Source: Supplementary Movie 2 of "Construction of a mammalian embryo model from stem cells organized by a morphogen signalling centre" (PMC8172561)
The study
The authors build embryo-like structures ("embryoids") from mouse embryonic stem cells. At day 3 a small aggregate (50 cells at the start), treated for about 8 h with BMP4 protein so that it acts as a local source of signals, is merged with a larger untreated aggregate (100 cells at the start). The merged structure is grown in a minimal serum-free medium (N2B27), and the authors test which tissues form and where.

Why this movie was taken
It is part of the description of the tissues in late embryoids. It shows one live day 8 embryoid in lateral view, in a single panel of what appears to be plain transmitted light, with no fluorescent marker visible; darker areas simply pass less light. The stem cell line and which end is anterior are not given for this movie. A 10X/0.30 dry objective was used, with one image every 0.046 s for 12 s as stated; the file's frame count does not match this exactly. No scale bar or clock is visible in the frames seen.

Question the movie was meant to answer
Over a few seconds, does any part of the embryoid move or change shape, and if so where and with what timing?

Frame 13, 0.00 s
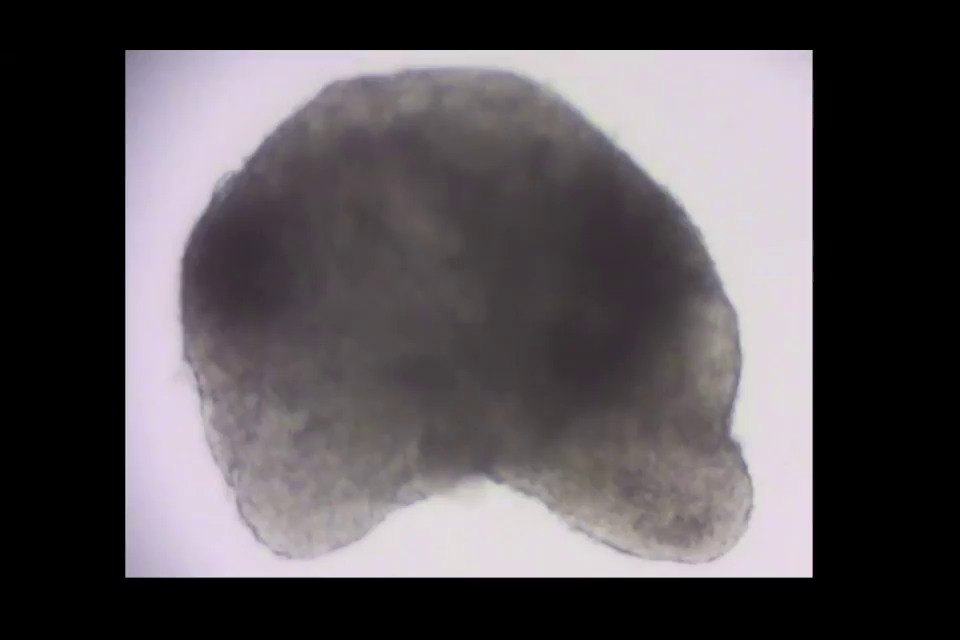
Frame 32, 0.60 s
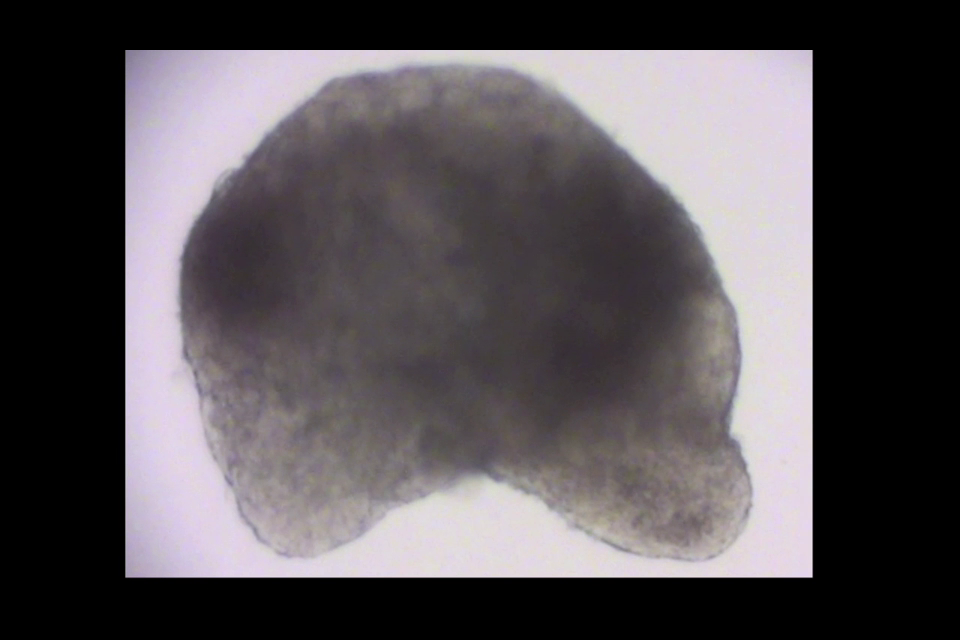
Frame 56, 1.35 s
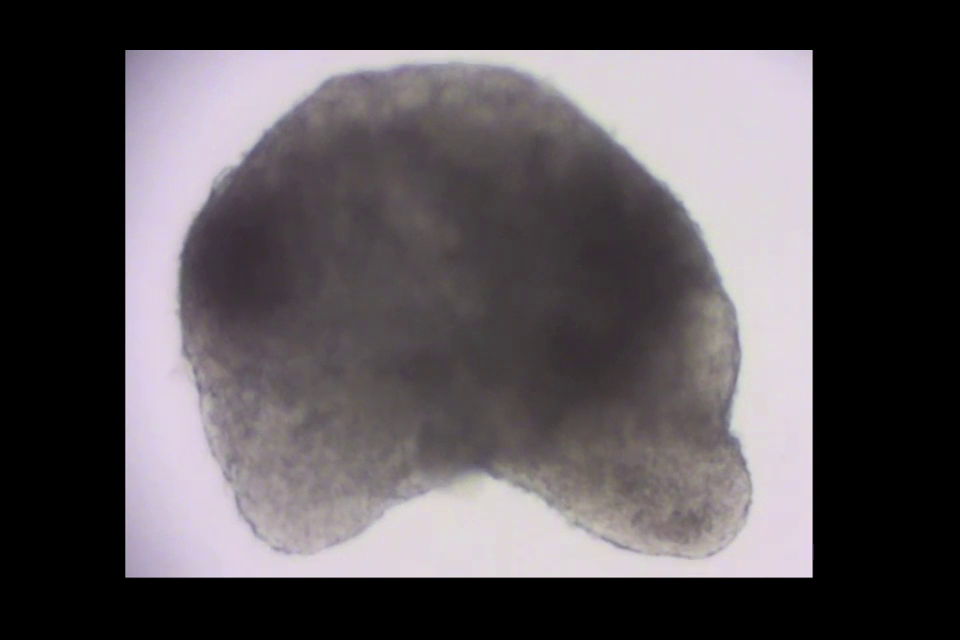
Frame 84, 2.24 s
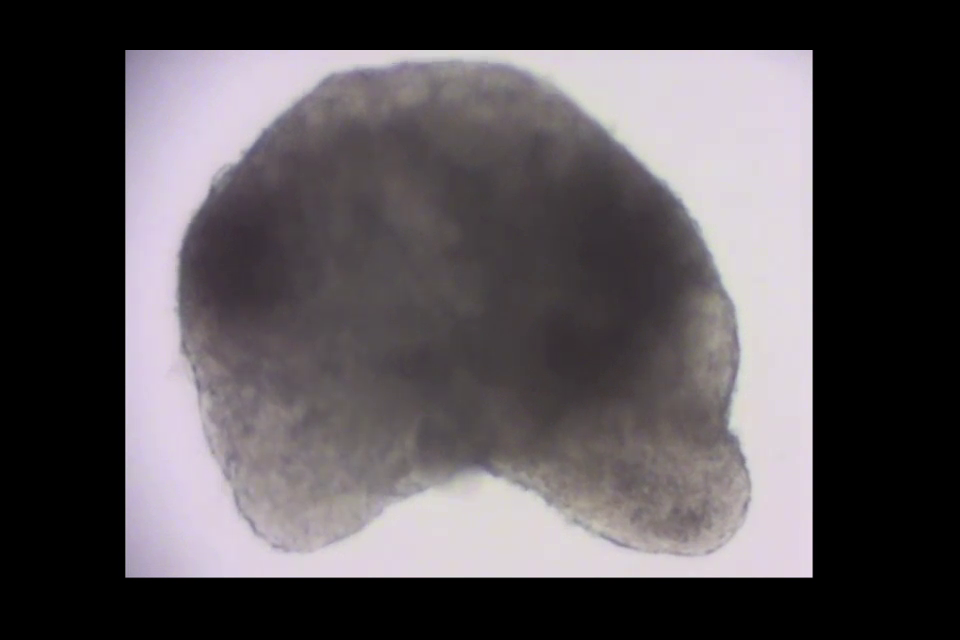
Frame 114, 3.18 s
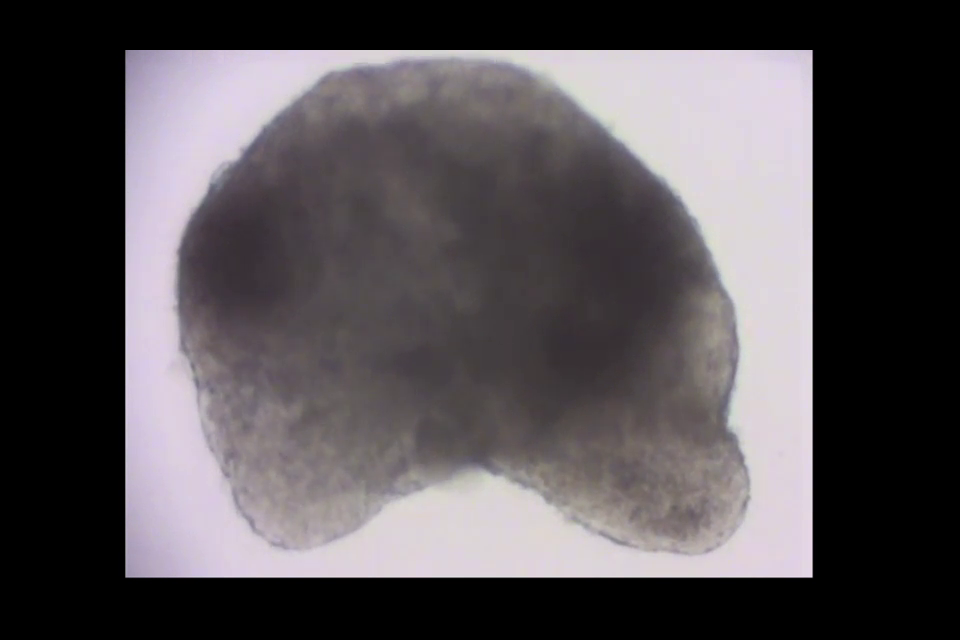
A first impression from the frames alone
At every beat the lobe's core and outer wall slide in opposite directions. Seen in the notes: the core moves into the body while the outer wall slides toward the tip, without puckering, and the notch-side wall also moved opposite to the core in the beat where it was described. Drift or a contracting surface sheet would not give this. Inference: the contractile cells may form a tube, sac or strand under a compliant cover, perhaps separated by fluid or loose matrix, like a heart tube in a pericardial cavity. Two tissues overlapping at different depths in a projected view would look similar, so the architecture is uncertain.

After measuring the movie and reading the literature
Beating lobe's core and wall move oppositely
In all 11 beats measured in one embryo model made from mouse stem cells, the outer wall of the beating lobe shifted towards its tip while part of its inner tissue shifted back into the body; the change between them is gradual, so layers slipping past each other are not shown.

What cannot be tested comes first: there is one embryoid, one focal plane, no muscle marker, no section, and the only other movie is of a younger, non-beating stage. The movie can settle movement, not architecture.

The source paper says that ventral-anterior heart-like tissue begins beating at day 7.5 and cites this movie. The first reader noticed that core and wall of the larger lobe move oppositely, and suggested a contractile tube or strand beneath a loose cover.

The movement is real. After removing a slow drift, twelve beats appear, about one per second. In all eleven beats measured, the outer wall moves about two to three and a half pixels towards the tip while a deep part of the core moves two to three pixels towards the body. Comparing rest with rest gives 0.22 pixel or less, and the other lobe moves about half a pixel. Raw kymographs show it without tracking.

Several measurements narrow the claim. Core tissue near the wall travels with the wall, one core site is undecided, and inner tissue near the tip also goes tipward. The notch wall moves tipward at one site and hardly at another. The top of the embryoid moves too. So the lobe is not simply split into a core and a wall.

Nor is there a visible slip plane. In every one of eleven beats, the change in direction takes 24 to 48 pixels, median 42. An imposed slip gives 6, an imposed overlap of two textures 18, and an imposed ramp 42. Against this, single rows are noisy and five of 55 look as narrow as a slip; only one overlap profile was tried. In-plane rotation does not fit the gradients, but tilt out of the plane is not excluded, because contrast falls slightly at the peak. The core trails the lower wall by about 0.08 s in every beat, under two exposures; whether that is a travelling contraction or passive delay is untested.

I favour uneven contraction shearing a continuous lobe. The paper's Myl2 stains show a compact mass at the ventral tip, but in other embryoids and in projection. A soft matrix beneath a cover would also look graded, so the tube remains possible, though unlikely.

The paper reports beating but not this counter-motion in what I examined. The nearest paper I opened shows depth-dependent contraction in cardiomyocyte clusters and warns against single-plane reading; the rate matches the early mouse heart. What remains new is a modest detail of one beating lobe, and its cause is open.

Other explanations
(1) Two tissues at different depths overlapping in projection: about 20%. For: single plane, thick sample. Against: a graded overlap of two independent textures gave an 18-px transition (rows 12-30) and correlation falling to 0.76 mid-transition, against 42 px and about 0.85 in the data. Only one overlap profile was simulated, so wider overlaps remain possible, and data correlation is also only 0.77-0.92 elsewhere in the core.
(2) First reader's model, contractile tube, sac or strand under a compliant cover with fluid or loose matrix: about 10%. For: opposite motion, core lag. Against: a clean fluid gap should give a step, and 0/11 beat-median profiles do; no lumen or gap seen; lower wall seems to shorten along its length, not expected of a purely passive cover (patchy). A soft matrix is not excluded.
(3) Rocking or tilt: about 9%. In-plane rotation alone fails (-0.030 v +0.001), although horizontal fit is poor (R2 0.11). Out-of-plane tilt is not excluded: wall contrast falls about 10% and core 7% at peak, right lobe unchanged.
(4) Drift, compression or registration artefact: about 1% (null 0.22 px or less, right-lobe control, raw kymographs).

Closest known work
Nearest: PMC10643565 (opened, passages): label-free brightfield tracking of human cardiomyocyte clusters; contraction differs with depth and orientation, and the authors warn that single-plane 2D reading can mislead. Same: brightfield motion differing within one beating mass. Different: human clusters, no lobe of an embryo model, no opposite wall and core motion in the passages read. What is left as new: the beat-locked wall-versus-core opposition in one mouse embryoid.
PMC8172561 (source, opened): beating tissue, no motion pattern.
PMC9534772 (opened, passages): D8 ETiX embryoids with a beating heart-like structure; no motion map in passages read.
PMC5059139 (opened, passages): mouse crescent beats about 30 rising to about 60/min with laterally spreading calcium waves; same rate as here, makes a short lag unsurprising.
PMC6463132 (opened, passages): heart tube of myocardium, jelly and endocardium in pericardial fluid; the layered model, in vivo.
PMC5731822 (opened, passages): splanchnic mesoderm slides over endoderm, over hours, not beats.
PMC8709242 (opened, passages): review of layered cardiac organoids.
PMC6895104, PMC10965069 (not opened): strain mapping of beating cultures.

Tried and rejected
Phase correlation for drift locked on the fixed background and jumped; replaced by alignment on the body. Dense Lucas-Kanade flow was noisy in the dark interior; patch correlation used instead, and vectors in very dark tissue and empty background ignored. Sharp slip, graded overlap and ramp were imposed on the resting image: slip rejected at this resolution, overlap disfavoured but only one profile tried. In-plane rotation rejected. Averaging over beats as the cause of the ramp rejected: it is present beat by beat. My first report said 60-70 px and correlation 0.83-0.99 through the ramp; the better figures are 42 px for 80-to-20% (about 70 px end to end) and down to about 0.80 in single rows. Strain maps are patchy, so no contracting spot is named. Eight literature searches found no report of this counter-motion in an embryo model.

